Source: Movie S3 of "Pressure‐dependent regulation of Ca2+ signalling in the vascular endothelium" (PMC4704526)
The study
The authors put a miniature side-viewing optical probe inside intact, pressurised rat carotid arteries, image about 200 connected endothelial cells at once, and study how they respond to a chemical stimulus and to pressure inside the artery.

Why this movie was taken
It compares the response to acetylcholine (ACh, 100 µM, added to the bath outside the artery) at three pressures in one artery. The endothelium is loaded with the calcium indicator Oregon Green BAPTA-1. Panels, left to right: 60, 110 and 160 mmHg (labelled), each a separate ACh application after washing and 20 min of re-equilibration. Green is calcium activity at that moment (change between successive images); greyscale is a standard deviation image showing only cells that were active during the recording. Each bright spot is a cell; individual cells could not be matched between pressures. Acquired at 5 Hz; no clock is printed, and the time between frames in this file is uncertain. Scale bar 100 µm.

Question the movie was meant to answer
Does the endothelial calcium response to ACh depend on the pressure in the artery, and if so, how?

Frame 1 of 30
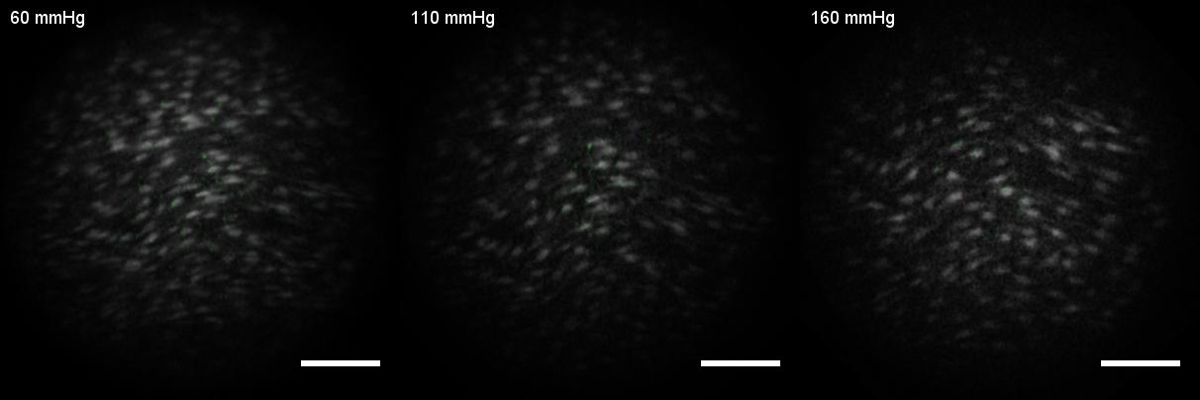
The endothelium, the single layer of cells lining the carotid artery, is close to rest in all three panels. The signal for momentary calcium change is limited to a few faint specks at 60 and 110 mmHg and almost nothing at 160. Those specks could be small spontaneous calcium events or noise in the image subtraction. The many elongated grey cells do not show present activity: they mark every cell that will respond at some point in the recording, so all three pressures recruit a large population.

In endothelium generally, ACh binds muscarinic (mainly M3) receptors, and Gq and phospholipase C then make IP3, which releases calcium from the endoplasmic reticulum; calcium entry helps sustain the rise. Calcium activates nitric oxide synthase and potassium channels, which relax the surrounding smooth muscle. Here ACh is added outside the artery, so it must cross the wall before reaching these cells.

Raising the pressure distends the artery and stretches and flattens its lining. The experiment asks whether this changes how many cells respond, how strongly and how synchronously. Grey cells look somewhat sparser at the higher pressures, but a distended wall also puts fewer cells in view, so this alone does not show weaker recruitment.

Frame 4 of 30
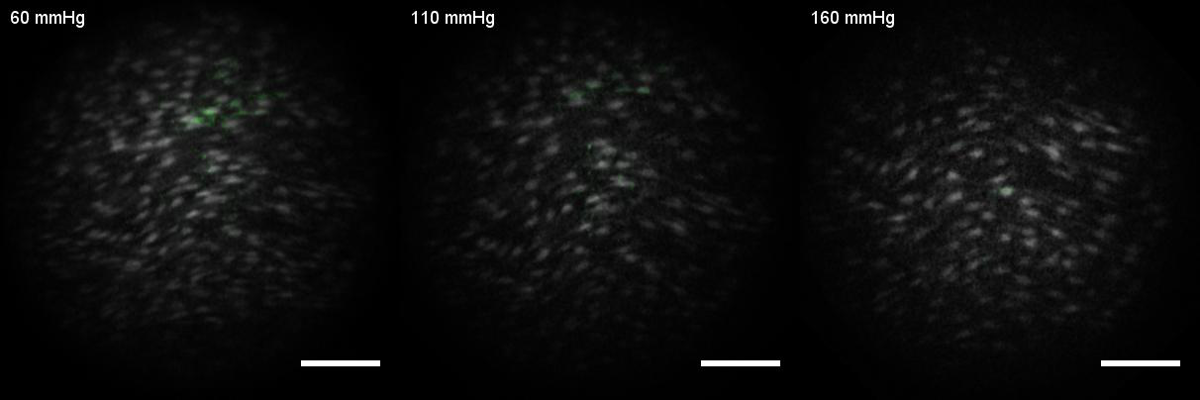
The endothelium is beginning to respond to ACh, and it starts locally. At 60 mmHg, a cluster of neighbouring cells goes from barely detectable to clearly active between frames 3 and 4, while most of the sheet stays quiet. At 110 mmHg a smaller, fainter group starts in a similar part of the field, and at 160 mmHg essentially one cell brightens.

These first cells are probably releasing calcium from the endoplasmic reticulum through IP3. They may lead because ACh crosses the wall there first, because they are more sensitive, or because they share signals through gap junctions; the frames cannot separate these. In this type of artery, cells of similar ACh sensitivity do lie in clusters, where M3 receptors are denser [PMC4836367]. Fewer and weaker early responders at higher pressure would fit pressure suppressing the response, but the three applications may not be exactly aligned in time, so a delay is equally possible.

Most of the earlier specks fade over these frames, so they are not a fixed background. They could be noise or brief spontaneous calcium events, because averaging of successive images would hold either at one spot for several frames.

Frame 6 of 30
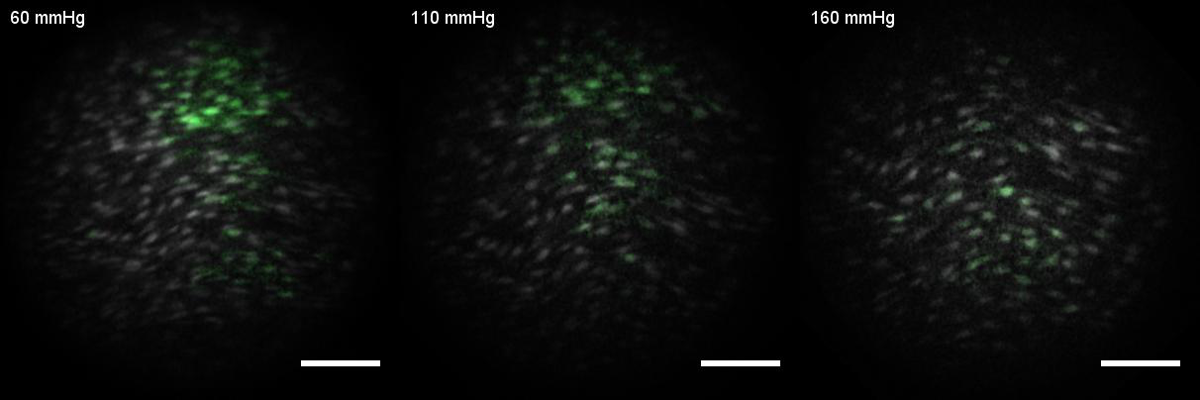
The endothelium is now recruiting cells quickly at all three pressures, in patches. At 60 mmHg the first cluster widens and intensifies over successive frames. Since the signal reports change, these cells' calcium is probably still climbing, consistent with continuing IP3-driven release. By frame 6 a separate group has started well away from it, with scattered responders between, while one flank of the sheet stays mostly quiet. At 110 mmHg the first group also spreads and a second appears mid-field.

Distant groups igniting almost together, with quiet cells in between, argue against a single wave passing cell to cell from the first cluster. Uneven ACh arrival or patches of more sensitive cells fit better, though local gap-junction spread within a patch remains possible.

At 160 mmHg the lone early cell is joined by about 25 scattered cells, so its sparse start did not mean that the rest of the sheet was unresponsive. This does not prove a delay, because weak rises become visible later even if they start at the same time. Most of these cells lie in the half of the field opposite the first clusters at 60 and 110, so the order of activation already differs. Their fainter signal suggests a smaller or slower calcium rise, although dye loading or display scaling could contribute.

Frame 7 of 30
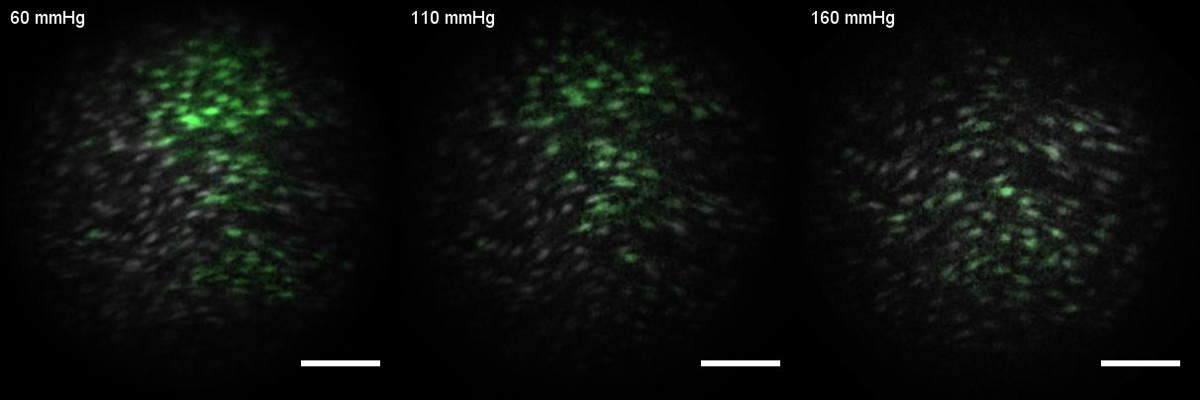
The endothelium's response is building at 60 and 110 mmHg mainly in cells that had already begun. At 60 mmHg the first cluster strengthens, and faint cells between it and the distant group brighten where they lie, so the two now join into a loose band. These middle cells rise together with no visible front crossing them, which fits many cells each releasing their own stored calcium as IP3 builds up better than a relay from the first cluster. Some cells within the band remain quiet beside active neighbours, probably because their sensitivity to ACh differs.

The flank beside the band is still largely silent, yet its grey cells will respond during the recording, so they are late rather than unresponsive. Later ACh arrival or a higher threshold could explain this.

At 110 mmHg the existing patches also intensify. At 160 mmHg recruitment is the main event: the number of visibly active cells about doubles in this step, and they are scattered widely, mostly weaker than the brightest at 60. High pressure therefore has not blocked recruitment; any suppression looks more like a smaller or slower rise per cell.

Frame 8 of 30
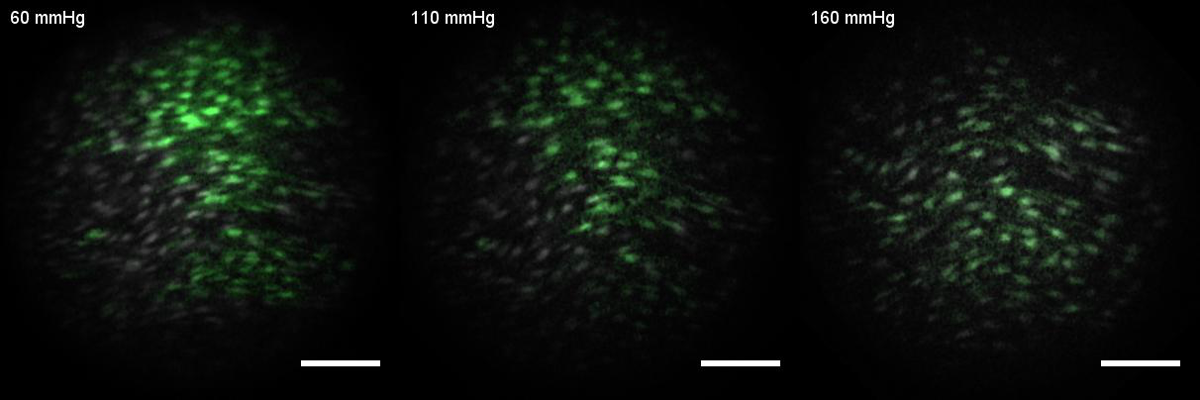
The endothelium is still recruiting cells, now mostly at the edges of groups already active. At 60 mmHg the band fills in and the distant group widens, while a few cells bordering the silent flank change from inactive to weakly active. Most of that flank remains quiet. A small patch inside it, away from the band, also strengthens, so contact with active neighbours is not the only route to activation; ACh arrival or each cell's own threshold probably contributes. At the border, gap-junction spread of IP3 or calcium remains possible.

The earliest responders keep a strong change signal, suggesting their calcium has not yet levelled off, although the brightest may be at the display limit.

At 110 mmHg new responders appear around the existing patches, with one flank also lagging. At 160 mmHg the summed signal nearly doubles as about 30 more cells join and active ones strengthen across most of the field, without a comparably large silent flank. The number of active cells there now matches that at 110, yet each is generally weaker. Pressure therefore still seems to reduce the size or speed of each cell's signal more than the number of cells recruited.

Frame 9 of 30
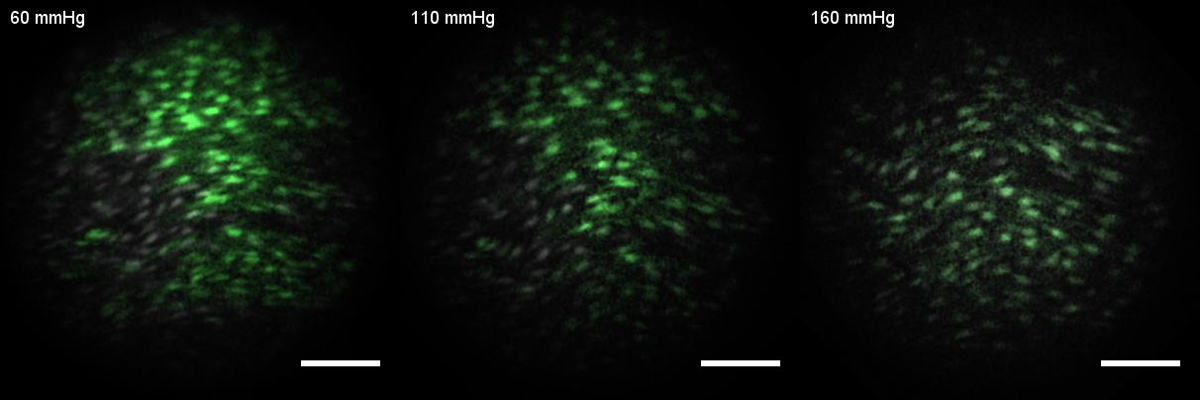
The endothelium at 60 mmHg is still drawing in late cells, and the silent flank is shrinking from its edges. Cells beside the first cluster go from barely active to clearly active, and a few on the opposite side of the flank also begin, but its core stays quiet. Along the middle of the band, several quiet cells still lie next to neighbours that have been strongly active for several frames. Calcium or IP3 passing through gap junctions is therefore not enough to ignite them quickly. Later ACh arrival or a higher threshold remains the likelier cause of their delay.

The early responders have not faded, so their calcium is probably still rising, with release and entry outpacing removal.

At 110 mmHg about 20 more cells become active, some in the lagging flank, and the summed signal grows by nearly a third. At 160 mmHg the signal still grows, by about a quarter, but almost entirely in cells already active. Recruitment there is therefore levelling off while 60 and 110 continue to add cells. Nearly all its visible responders are active together yet stay weak, which points to a smaller or slower rise per cell at high pressure.

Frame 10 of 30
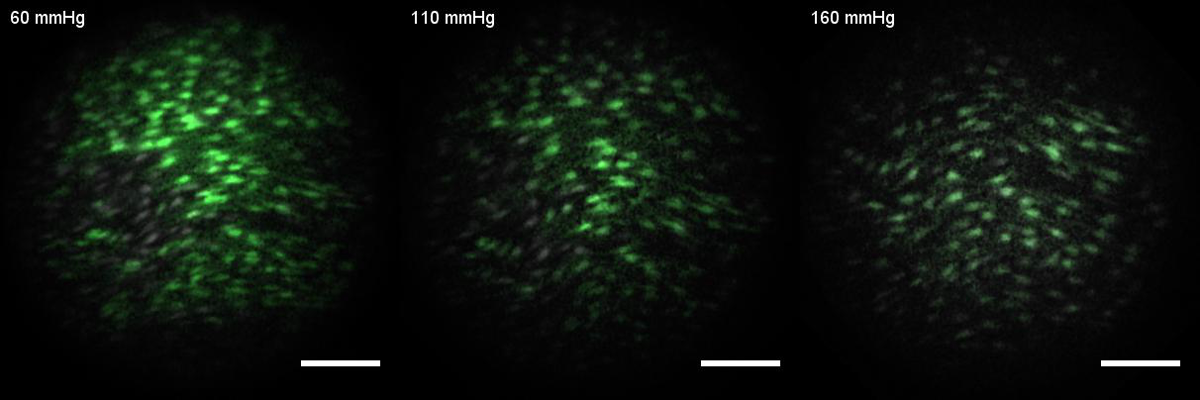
The endothelium at 60 mmHg is still adding late cells, while its earliest responders have just passed their fastest rise. Weakly active cells at the outer edge of the first cluster strengthen, and more of the sheet beyond the far side of the silent flank joins in; the very first cells weaken slightly. Within the flank, a few cells next to the band turn faintly active, but most of the core stays quiet. It is being eroded from several sides, with no single front crossing it, which again suits cells reaching their own IP3 threshold at different times. The faint rise between bright cells is probably dimly loaded or out-of-focus cells, so it is not evidence of spread.

At 110 mmHg the lagging flank gains while earlier cells begin to weaken, so the summed signal is near its peak. At 160 mmHg the response has turned over: about as many cells weaken as strengthen, and those weakening lie mainly in the half of the field that led. Because the signal reports change, this means calcium there is rising more slowly, not that it is falling. The sheet at high pressure has therefore passed its fastest rise earlier in this clip than at 60, without reaching the same strength.

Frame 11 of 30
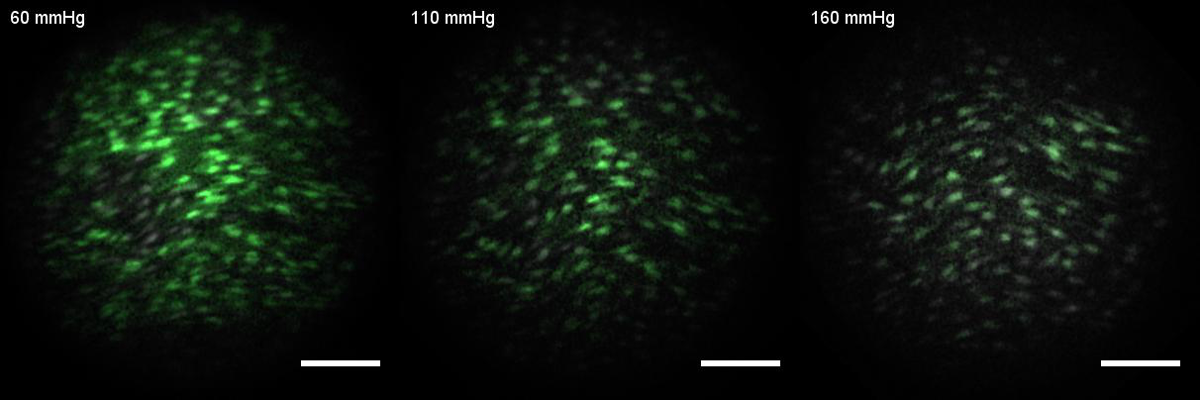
The endothelium is passing its phase of fastest calcium rise, starting with the cells that led. At 60 mmHg the summed signal is at its height, but many cells in the first cluster now give a weaker change signal, while those between the cluster and the silent flank stay bright and one at the border strengthens. This uneven fading is unlikely to be a display effect. Because the signal reports change, it means calcium is rising more slowly in the early cells, not necessarily falling. Probably IP3 receptors are closing at high calcium, stores are emptying and pumps are catching up.

The flank's core still lags, so neighbouring regions are now in different phases of the response.

At 110 mmHg the earlier group also dims, while cells in the lagging flank strengthen. At 160 mmHg the weak signal falls by more than a quarter and hardly any cell still strengthens, so the slowing is shared across the sheet instead of being offset by a late region. A weak rise that also ends soon favours a smaller total calcium rise at high pressure over a slow but prolonged one.

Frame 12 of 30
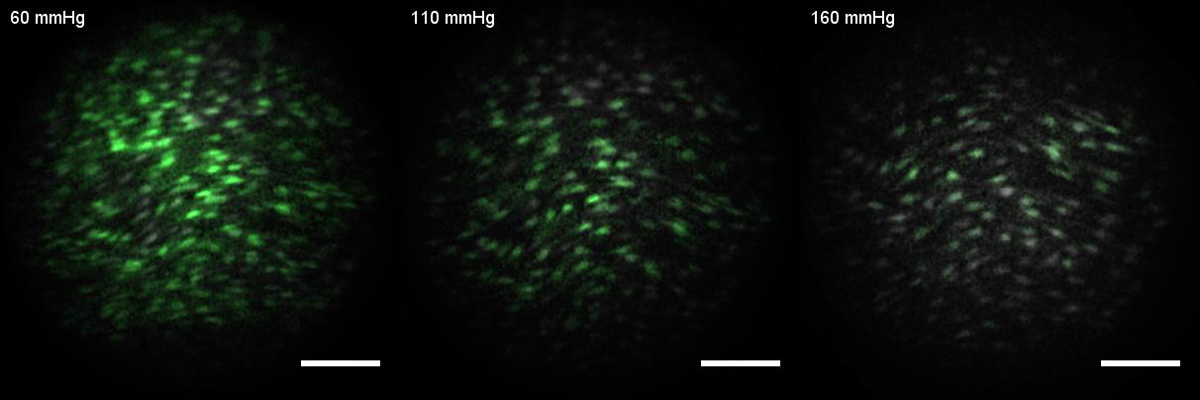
The endothelium is now split between cells finishing their calcium rise and cells only starting one. At 60 mmHg, the fading seen last frame spreads through the first cluster: several cells drop to a weak signal and some are now almost grey, so their calcium has nearly stopped rising, with removal probably close to matching release and entry. Cells beside the silent flank stay bright, and inside it a few grey cells turn faintly active. These late starters support the view that the flank is delayed rather than unresponsive. Neighbours that began earlier are generally stopping earlier, as expected if each cell's rise is self-limiting.

At 110 mmHg one group turns largely grey while the once-lagging flank remains active.

At 160 mmHg the signal nearly halves. Cells in the half of the field that led go silent first, leaving scattered active cells mainly in the other half, so here too the first to start are the first to stop. A typical cell's rise lasts about four frames, nearly as long as in the early cells at 60, but averaging of successive images probably sets much of that width. Being weaker and no longer-lasting, the rise at 160 most likely adds up to less calcium, barring poorer dye signal.

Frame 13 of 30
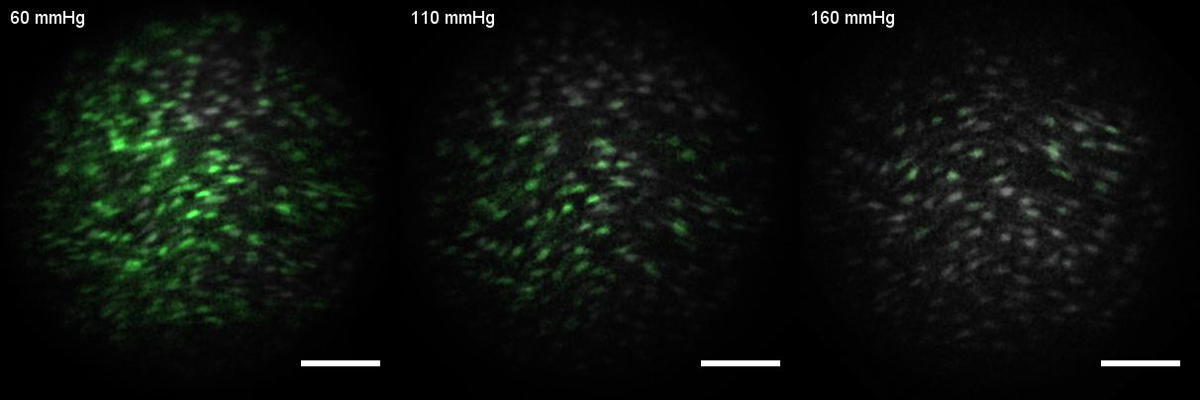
The endothelium's calcium rise is now ending region by region, and activity is shifting toward the cells that started late. At 60 mmHg, more of the first cluster turns grey and much of the side opposite the once-silent flank weakens, while the flank and its border stay active. A few cells in the flank's core gain a faint signal, so they are still joining in. Some mid-band cells also remain strongly active beside fading neighbours. These are mostly cells that began one to three frames later, so their late finish reflects a late start more than a longer rise. Whatever sets each cell's starting time therefore largely sets when it stops.

At 110 mmHg the same pattern is clearer: the early region is largely grey, and the late flank carries a growing share of the remaining rise. A similar lagging side at both pressures hints at a lasting regional cause, such as uneven ACh delivery or patches of less sensitive cells.

At 160 mmHg only scattered cells stay weakly active. This brief, weak rise further supports a smaller calcium response at high pressure, though grey cells may still hold raised calcium.

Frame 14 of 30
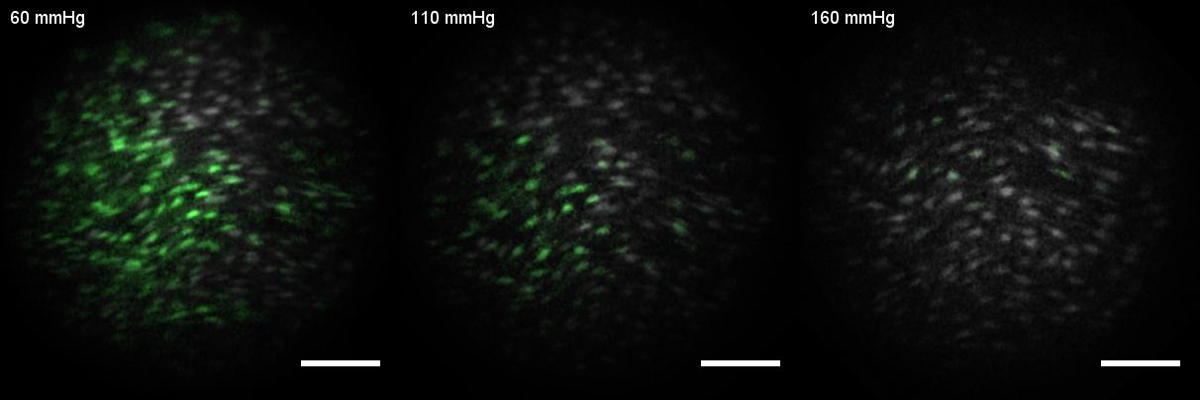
The endothelium at 60 mmHg is now split into a side whose calcium rise has largely ended and a late flank where it continues. The first cluster has gone almost wholly grey and the side opposite the flank keeps dimming, so release and entry there are probably nearly balanced by pumping; calcium may still be high. In the flank's core, several weakly active cells strengthen to a clear signal, but almost no wholly silent cell joins. Recruitment is therefore nearly complete, and the late core is reaching its own fastest rise while the rest of the sheet slows, with no front sweeping through.

At 110 mmHg the active cells thin out further, leaving mainly the corresponding side and a few mid-field cells. The same order of shutdown at both pressures supports a lasting regional delay, from ACh delivery or sensitivity.

At 160 mmHg only a handful of cells remain weakly active. Weak signals drop below visibility sooner, so the rise may look briefer than it is, but a smaller response still fits best.

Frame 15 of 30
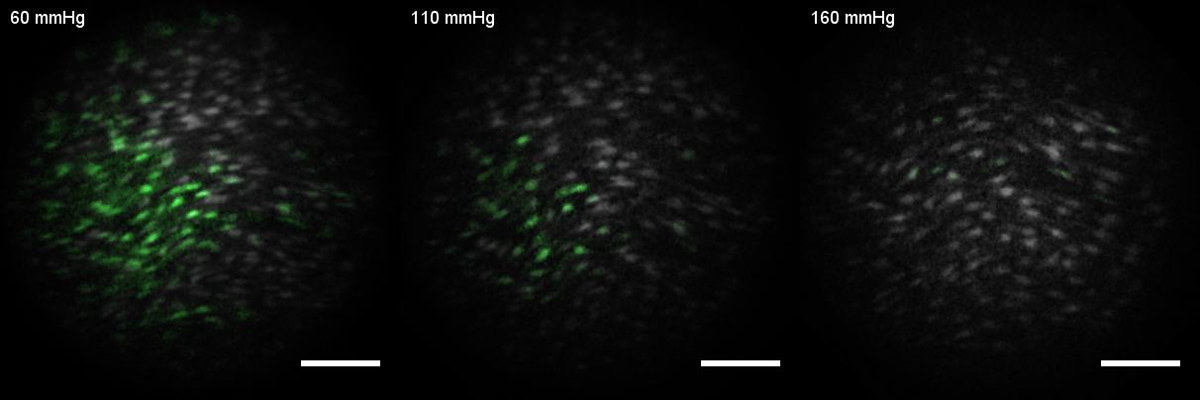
The endothelium is now finishing its calcium rise, and recruitment at 60 mmHg has effectively ended. There, cells bordering the already quiet region turn from weakly active to grey, and the side opposite the late flank loses most of its remaining signal. Cells along the flank's outer edge and at both ends also fade, so the active area shrinks from several sides toward the flank's core, where a few already active cells still strengthen.

The core was also among the last parts to start, so the shutdown largely repeats the order of activation. A regional difference in timing, probably from ACh arriving later there or cells needing more of it, would explain this, with differences between cells leaving single bright ones beside grey ones. Weaker signals at the edge of view would also disappear first.

At 110 mmHg, several mid-field cells and those opposite the flank go grey, leaving one compact late group on the same side as at 60. At 160 mmHg only a few faint cells remain, and one of these has only now begun a clear rise. The rise thus ends first where it was weakest, though grey cells may still hold raised calcium.

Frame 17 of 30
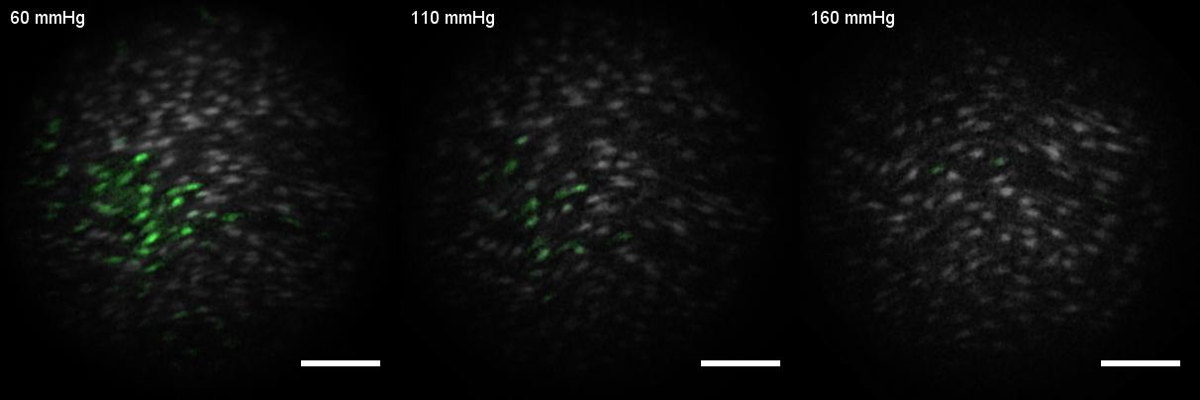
The endothelium's calcium rise is now ending even within the late flank at 60 mmHg, and almost no new recruitment is visible. The active area keeps shrinking from several sides over two frames. Cells bordering the quiet region go grey, and so do many along the flank's outer edge, leaving a core of strongly active cells, which itself starts to weaken. Last in, last out fits a self-limiting rise in each cell, though weaker signals at the edge of view would also disappear first.

Within the core, some cells hold their signal while immediate neighbours fade, so gap-junction coupling, if present, does not make them stop together.

At 110 mmHg the late group thins to scattered, mostly weaker cells. At 160 mmHg only two faint cells remain, and both strengthen over this interval. They are late starters, not the last of the main response to fade, so a few cells are slow to respond even where most of the sheet rose nearly together. The rise still involves most cells, and is strongest, at 60, consistent with pressure reducing the response.

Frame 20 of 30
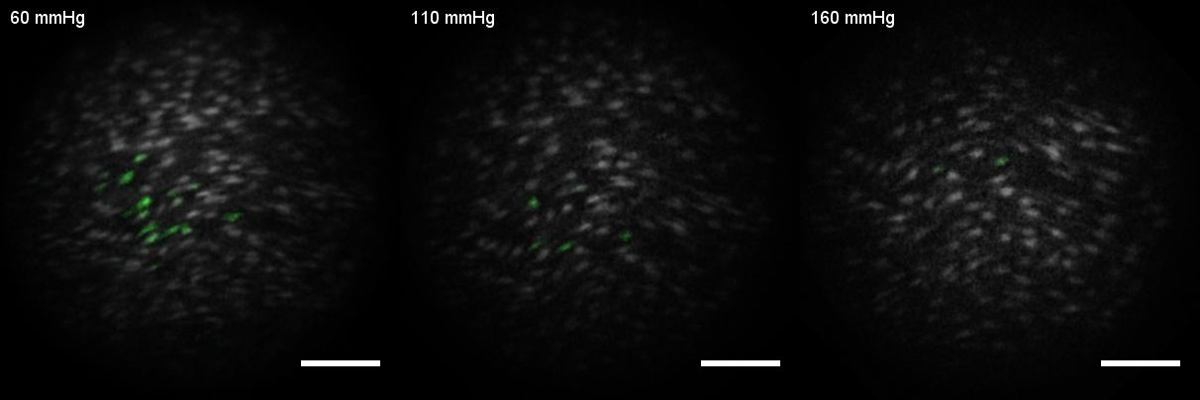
The endothelium's initial calcium rise is nearly over at all three pressures, leaving isolated late cells. At 60 mmHg, the flank's outer group falls silent and its core breaks into about a dozen active cells among grey ones, most of the loss coming early in the interval. Calcium release and entry are probably now balanced by pumping in most cells, so calcium may have plateaued rather than returned to rest.

The core does not stop as a unit. One cell strengthens as its immediate neighbour turns grey, and another, barely active before, becomes clearly active between two active cells. A few cells were therefore still accelerating, so recruitment had not quite ended at frame 17. This late start could reflect a high threshold or a gap-junction contribution from its neighbours.

At 110 mmHg about four cells remain, at least two of them strengthening late in the same way, and at 160 the same two faint cells persist, one still strengthening. Every pressure thus has a few slow cells, and the contrast now lies more in how many cells rise late, and how strongly, than in when the last one stops.

